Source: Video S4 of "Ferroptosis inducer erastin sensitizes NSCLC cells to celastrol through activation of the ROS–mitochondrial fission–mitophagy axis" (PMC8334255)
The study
The authors treat cultured human non-small-cell lung cancer cells with two compounds, erastin (a small molecule that blocks cystine uptake) and celastrol (a plant triterpene), alone or combined, and test how the cells respond.

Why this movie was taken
It is one of four movies of HCC827 cells (untreated, erastin, celastrol, both); the caption says this one shows the combined treatment. The file number does not match the video number, so identification rests on the caption. The method appears to be the quantitative holographic phase microscopy described for the related figure. No fluorescent marker is described: the black-red-white colour scale shows cell height, from 0 (dark) to 24 µm (white). It is a single panel, drawn as a tilted surface view. The horizontal scale bar is 200 µm. The main doses in the paper are 2.5 µM erastin and 1.25 µM celastrol, with 24 h treatment for the related images; the movie's own dose, frame interval and start time relative to drug addition are not stated, and no clock is printed.

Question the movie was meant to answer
Does the shape or height of HCC827 cells change over time with both compounds present, and if so, how?

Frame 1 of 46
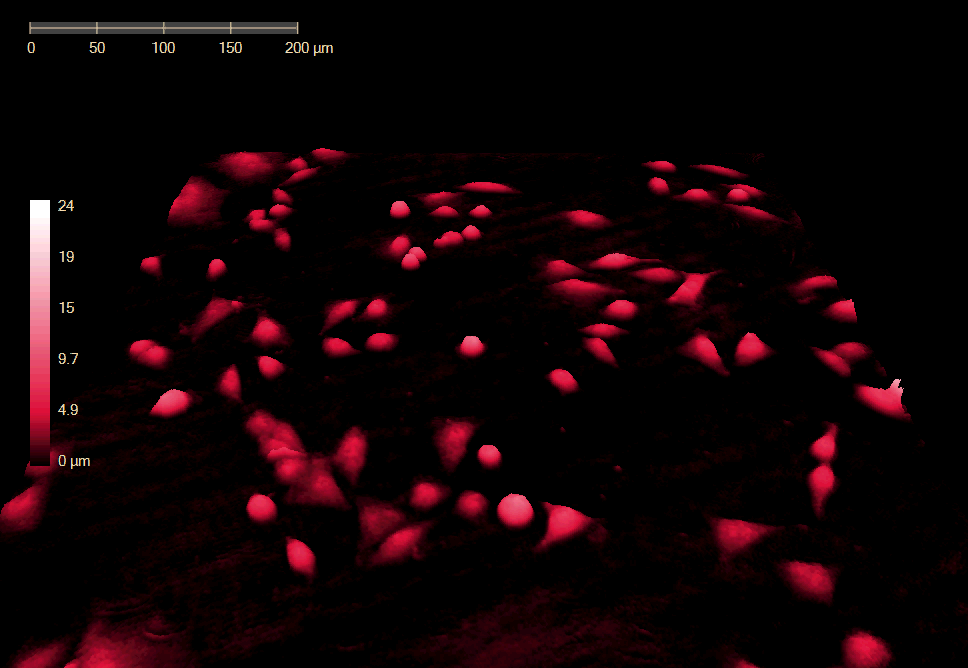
HCC827 cells are human lung adenocarcinoma cells that normally grip the dish through integrin adhesions and flatten by tension and protrusion of their actin cortex, so their height profile reports how well adhesion, cytoskeleton and volume control are holding. Contrast here is optical phase delay converted to height, so a change in internal density could also read as a change in height.

The two drugs probably converge on thiol chemistry. In other work, erastin blocks the cystine/glutamate antiporter, starving cells of cysteine for glutathione and weakening their defence against lipid peroxides; celastrol reacts with protein thiols, raises oxidative stress and disturbs protein folding. The test is whether cells facing both can keep their shape.

At this point most cells are still attached and spread: many are triangular or spindle-shaped, with a thicker centre, probably over the nucleus, thinning into low margins and pointed ends. They lie sparsely, singly or in small clusters, and most stand roughly 5–8 µm high. A minority are compact domes, the tallest perhaps 10–15 µm; these could be mitotic, loosely attached or already stressed, and one frame cannot separate these. Because the start relative to drug addition is unknown, this is a reference state, not necessarily an untreated one.

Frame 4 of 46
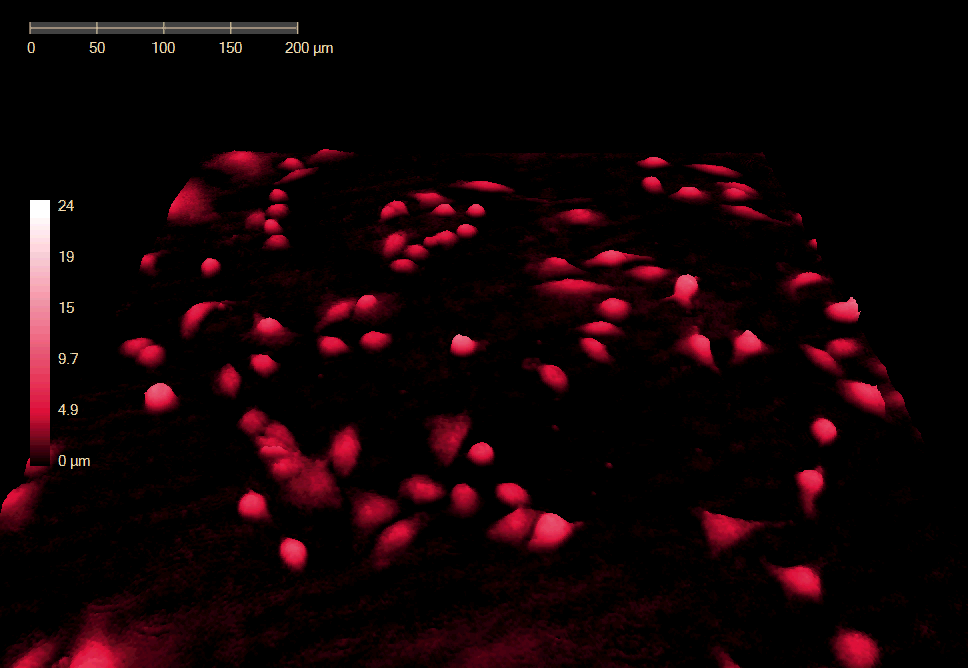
At least some of these cells are still finishing division with both drugs presumably present. The tallest dome, beside the large triangular cell, is replaced within one frame by two smaller cells in contact. This fits a mitotic cell completing cytokinesis, which settles the earlier ambiguity for that dome. By now one daughter is lower and broader against the triangular neighbour, so it is probably rebuilding adhesions. A round cell in the upper cluster also appears to split in two, though less clearly.

Other cells are losing spread area. A spindle-shaped cell in the dense upper group draws in its ends step by step and becomes a tall ball on a narrow foot, while the stacked pair near the edge separates and its upper member rounds up. Detaching adhesions and cortical actomyosin tension would produce this, either on entry into mitosis or under drug stress; only a later division or failure to respread can distinguish them. Most cells remain attached, without widespread swelling or collapse.

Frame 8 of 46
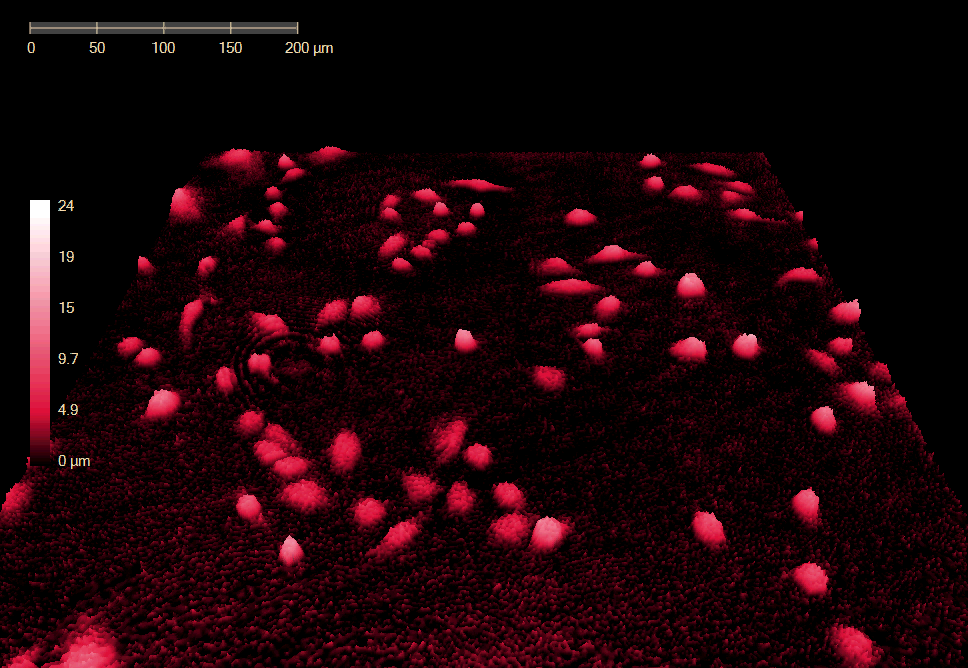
The cells are now giving up their spread shape across much of the field, which points to a shared stress response rather than individual entries into mitosis. The isolated triangular cell pulls in its corners within two frames and becomes a smooth oval; its pointed neighbour and the broad, flat cell at the end of the chain also shorten into compact mounds. As their margins withdraw, several bodies grow taller, so cytoplasm is probably being gathered inward by cortical actomyosin as adhesions release, without needing a gain in volume. Frame 8 is noisy enough to hide thin margins and roughen cell tops, but the retraction was already clear in the cleaner frames before it.

The ball on a narrow foot stays tall and neither divides nor respreads, which weakens mitosis as its explanation. Thiol stress on adhesion and cytoskeletal proteins could drive this, but the movie cannot show it. Several long, low cells farther back keep their shape, so the response is uneven, and no cell clearly bursts.

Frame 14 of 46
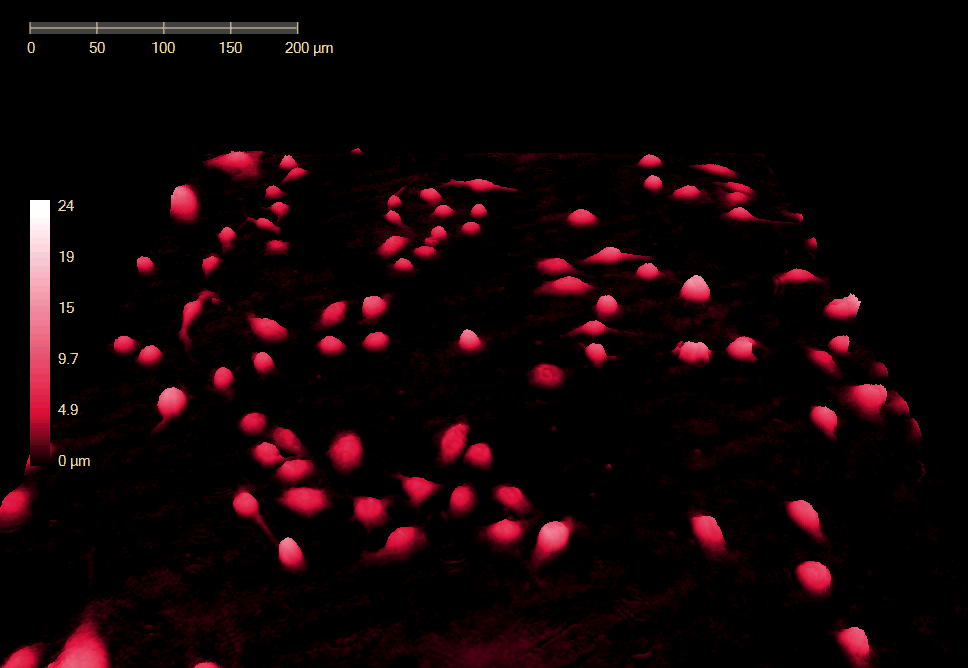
The cells are now mostly holding a partly retracted state: bodies stay compact while a few adhesion points still anchor them through thin processes. Several cells near the front are pear-shaped with a tapering tail, and one small cell, nearly oval at frame 7, draws out a strand by frame 9 that reaches its taller neighbour and thins by frame 14. This fits a cell body contracting faster than its last contacts release, as in a retraction fibre, though a new protrusion, a migrating cell's trailing tail or a leftover cell-cell bridge could look the same.

The first surface instability also appears. One of the formerly pointed cells to the rear has a fringe of small lobes around its foot in frames 9 and 10, then keeps a broad, double-topped mound. This looks like blebbing, in which cortical tension pushes membrane out where it has come loose, and here the fringe is largely drawn back.

Margin loss continues more slowly, and gaps open in the stack of touching cells, so cell-cell contact is probably weakening too. Typical peak height creeps up from about 7 to 8 µm, as expected if cells are still rounding, and none clearly lyses. The frame 8 reading needs softening: noise hid thin processes, so some cells were less rounded than they seemed.

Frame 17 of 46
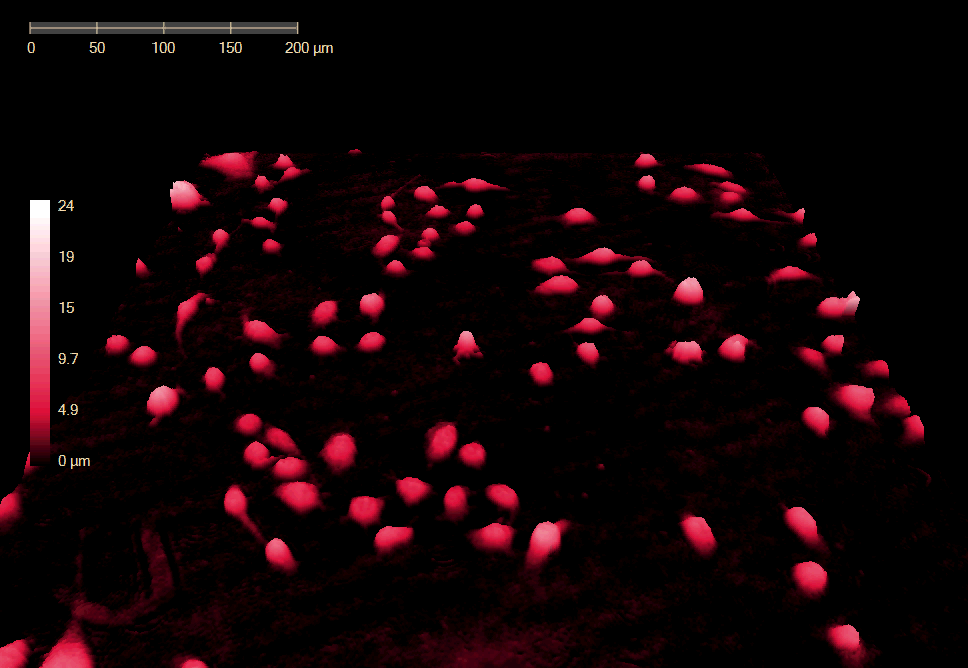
A second cell now enters violent surface remodelling, so blebbing is not confined to the rear cell that showed it first. The isolated compact cell in the middle of the field narrows into a taller peak, then by frame 17 has several small lobes around its foot. Actomyosin pressure pushing membrane out where it detaches from the cortex would do this, and could mark early death. Apoptotic blebbing and lipid-peroxidation damage remain possible, as does a mitotic cell blebbing; height alone cannot tell them apart. The cell's phase signal summed over its whole area, which follows dry mass, is unchanged, so no loss of contents is evident.

Nearby, a broad, low cell contracts between frames 14 and 16 into a smaller, smooth oval, while a front-group cell pulls in its tail. Most others hold their compact shapes, and the thin process between the separating front pair persists, so cells are responding asynchronously rather than collapsing together. The faint band beside the tall front cell appears only in frame 17 and may be phase background, so I would not call it a protrusion.

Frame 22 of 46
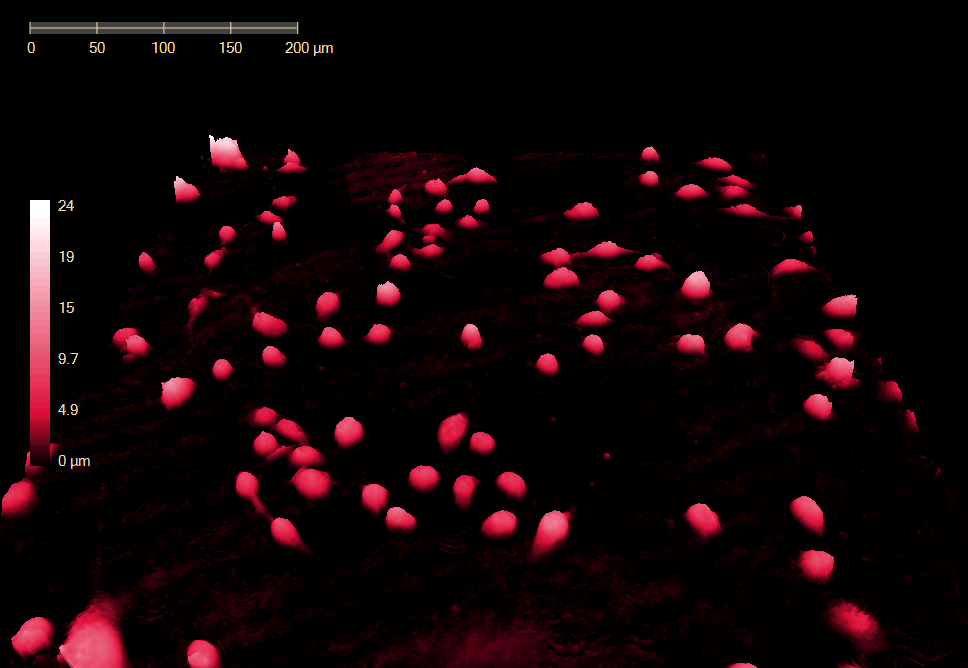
The cells are diverging. Most stay compact, but the long, curved cell at the rear left drops between frames 21 and 22 from a thick body to a thin, ragged strip. Its phase signal summed over the cell, which follows dry mass, falls by more than half in that single step. In other cancer cells such a steep loss marks membrane rupture or fragmentation (PMC6994697), so this is probably the first clear cell failure.

A cell at the right front corner also loses its dome, but differently. From frame 19 it sinks gradually from about 10 to 6 µm while its footprint widens and its summed signal stays near its earlier level. That fits flattening or renewed spreading better than lost contents, so a compact cell here is not necessarily dying.

The lobed mid-field cell is smooth again by the next frame and keeps its signal, so the cortex probably pulled the blebs back. A small rear cell likewise carries a side lobe around frames 18 to 21 and loses it by frame 22. A cell in the right-hand cluster turns lumpy around its foot, a candidate for similar blebbing. Elsewhere rounding continues: several front-group cells lose residual tails, and a small rear cell draws up into a narrow peak. The process joining the front pair persists. The rear corner cell's jump to near 24 µm could be rounding or a phase error at the field edge.

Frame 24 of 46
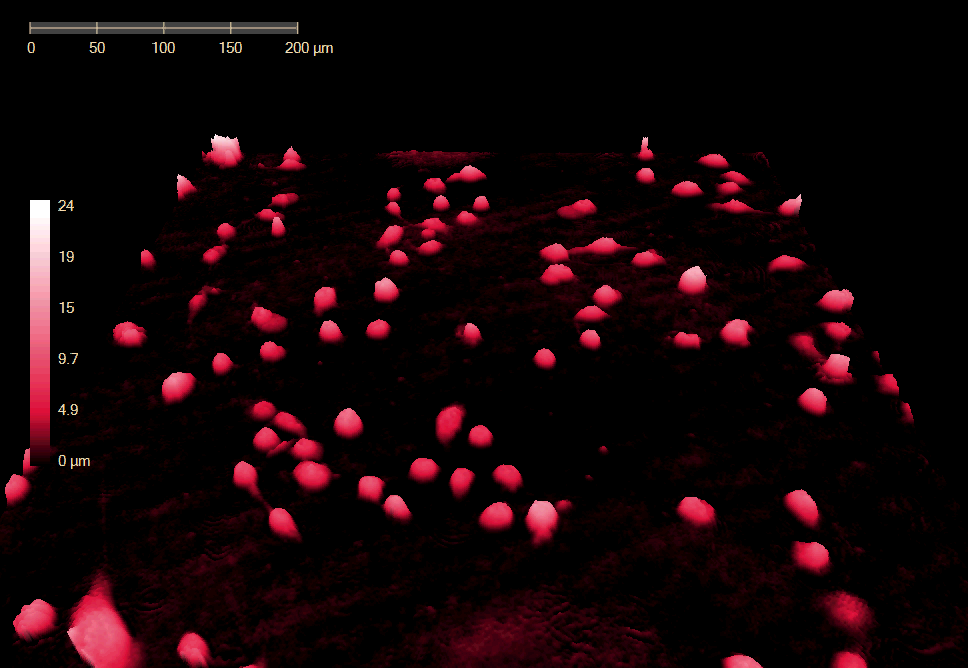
Surface instability is returning, and now contents are being lost with it, while most cells keep their compact shape. The isolated mid-field cell, smooth since its earlier lobes vanished, loses height and by frame 24 carries a small, dim lobe at its side. Its summed phase signal is down by about a third since frame 22, so this bout looks more damaging than the first, and early death is again a real possibility for it.

To the rear, the double-topped cell that blebbed earlier sinks between frames 22 and 23 from a firm dome to a low, lumpy mound and stays low. It loses nearly 40% of its summed signal in that step, which redistribution into blebs would not do; membrane rupture or shed fragments would.

The tall front cell abruptly pulls in its tapering end between frames 23 and 24, becoming a rounder body on a ragged foot with a small separate lump where its other tip had been. Its signal is not reduced. Contraction that tears a process from its last adhesion could leave such a fragment; a bleb on a hidden thread is also possible. The flattened cell at the right front corner stays broad and keeps most of its signal, so it still reads as a spread cell. The front pair's process still holds.

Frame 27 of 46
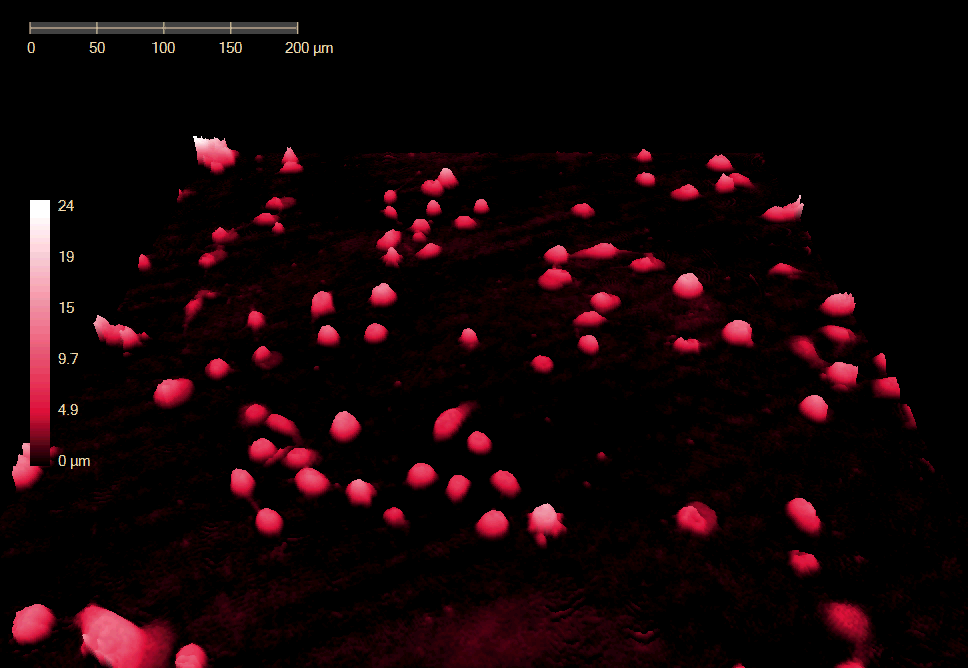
More cells are now losing control of their surface and contents. The compact cell standing alone near the front is dented by frame 25, then carries a broad, dim lobe at its side by frame 27; a smaller cell toward the rear does the same. Such low phase height suggests thin or watery blisters, as when membrane lifts off a failing cortex and fluid enters. The front cell's summed phase signal falls only slightly, so its blister probably still encloses its contents.

Others collapse outright. Two front cells drop abruptly to smaller, lower mounds, one by frame 25 and one by frame 26, and a broad rear-left cell with a dim side does so between frames 24 and 25. Each step of frame 25 takes about half the summed signal, as expected from rupture rather than a change of shape, and none recovers. The mid-field cell has lost its lobe but also half its earlier signal, so this is not the harmless retraction seen after its first blebs.

The tall front cell stays high with lobes around its foot and keeps its signal, so it is blebbing without collapse; its separate lump is only a nub on the body by frame 25, weakening my idea of an anchored fragment. Not every cell is failing: one oval cell extends a tapered end, the flattened right-front corner cell stays spread, and the front pair's process thins but holds.

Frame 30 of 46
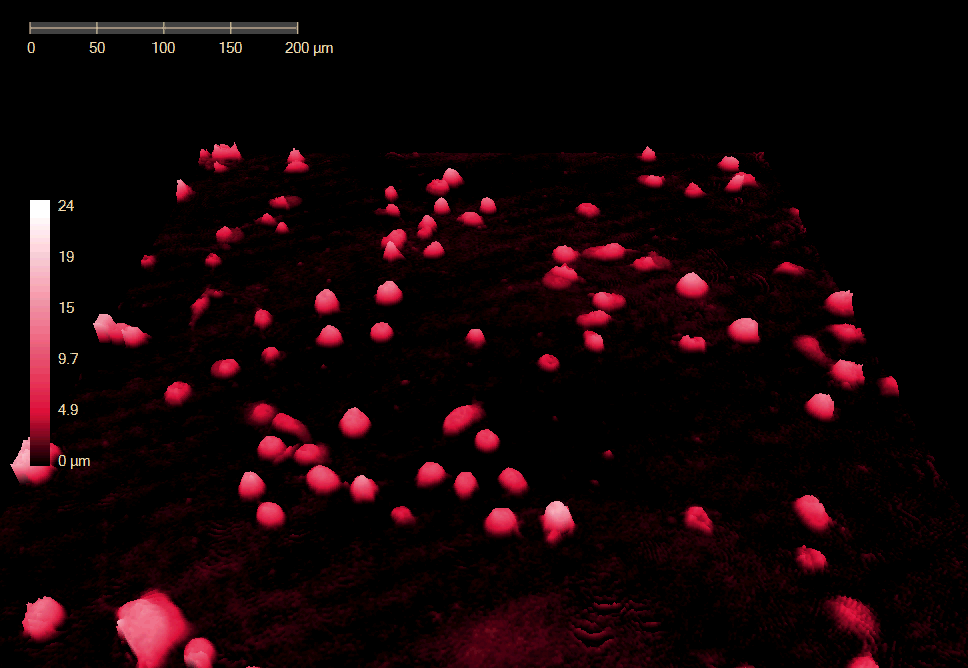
The blistered cells are shrinking without regaining a firm dome, so this looks like terminal injury rather than reversible blebbing. The small rear cell's dim lobe is gone by frame 28, leaving a small body. The isolated front cell keeps its lobe through frame 29, then loses it by frame 30, leaving a ragged remnant with a dented top. While blistered it still held most of its summed phase signal, but nearly half goes in that one step. A blister that bursts or detaches would do this; one simply drawn back into the cell would not. A smooth oval cell behind the front group drops to a smaller, rough mound between frames 27 and 28, also losing more than half its signal. Its neighbour gains a dim margin by frame 30, and dim lobes appear on cells of the rear cluster, perhaps the next to fail.

The front pair's long-lasting process fades and is no longer visible by frame 30, so that last contact has probably been released. The oval cell's tapered end shortens and blunts, weakening my suggestion of respreading there. The flattened corner cell stays broad with its signal intact, and many compact cells keep their height, including the tall front one, so failure remains staggered.

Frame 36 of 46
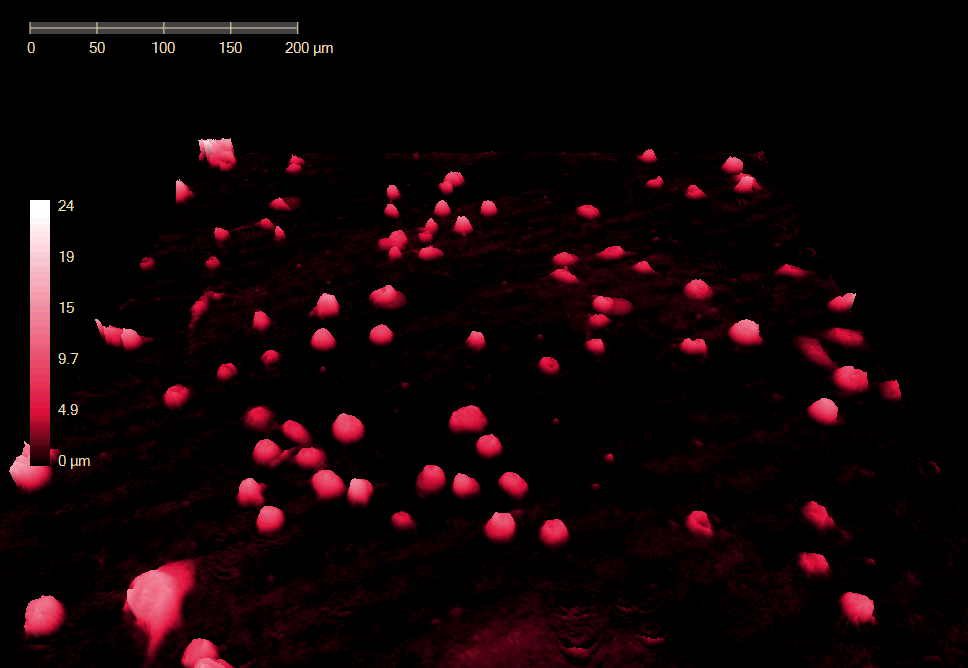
The blister-then-shrink sequence now recurs in many cells, making it a common route to injury here. In the rear cluster, three neighbours carry broad, dim blisters at frame 32 and are small mounds by frame 34. The cell suspected of being next, behind the front group, bulges at frame 31 and is a small mound by frame 32. Between frames 33 and 34 the tall front cell, a tall oval cell at the right front and the first cell to round into a ball all drop together; each loses half or more of its summed phase signal, so dry mass has probably escaped rather than merely moved. These cells touch no common neighbour, so the coincidence may be chance.

Other cells still change shape without losing signal. The flattened corner cell contracts abruptly between frames 32 and 33 into a firm dome about 10 µm high, so it had been spread, not emptied. At the right edge a once compact cell has sunk to about 5 µm and its neighbour lies elongated, as in respreading. The large front-edge cell, which already had broad margins, swings them round and now trails a tapered tail, suggesting working adhesion and protrusion.

New dim lobes appear by frames 35–36 on several firm cells. These could still retract, and their shape cannot distinguish ferroptosis from late apoptosis. The ragged band at frame 31 lasts one frame, so I would not read it as spreading.

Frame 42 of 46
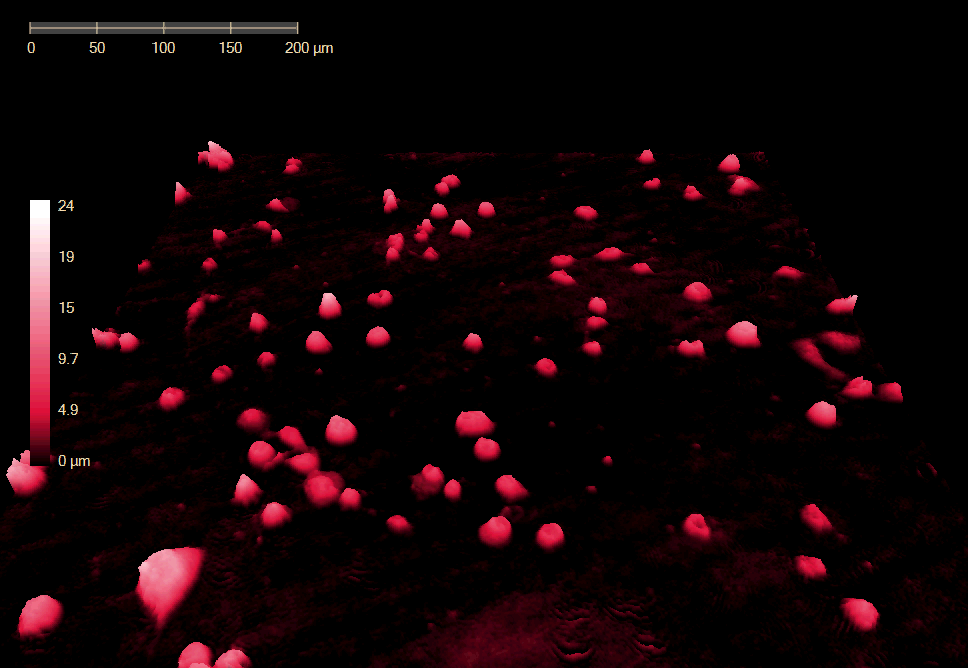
The blister-then-shrink route is being completed in cells that had only begun it. Two rear cells with dim lobes at frame 36 lose them by frame 37, leaving a small body in one case and a low, notched mound in the other; neither recovers, so these lobes were probably terminal.

In the front group, one cell gains a broad, dim skirt by frame 38, and another a side blister by frames 37–38. Both persist, and the skirted cell keeps about nine-tenths of its summed phase signal, so a blister can hold a cell's contents for several frames before any collapse. Two neighbours shrink abruptly, one by frame 38 and one by frame 40. Another turns ragged and leaves small fragments around its foot, which fits apoptotic-type budding, though torn blebs would look similar.

The large front-edge cell keeps a pointed margin until about frame 41, then draws it in and shortens its tail, so its adhesion and protrusion seem to be failing late. Toward the right edge a bulky cell that had long blebbed shrinks between frames 41 and 42, yet its elongated neighbour stays flat with a long process. The re-rounded corner cell stands firm at about 12 µm, so resistance still varies from cell to cell.

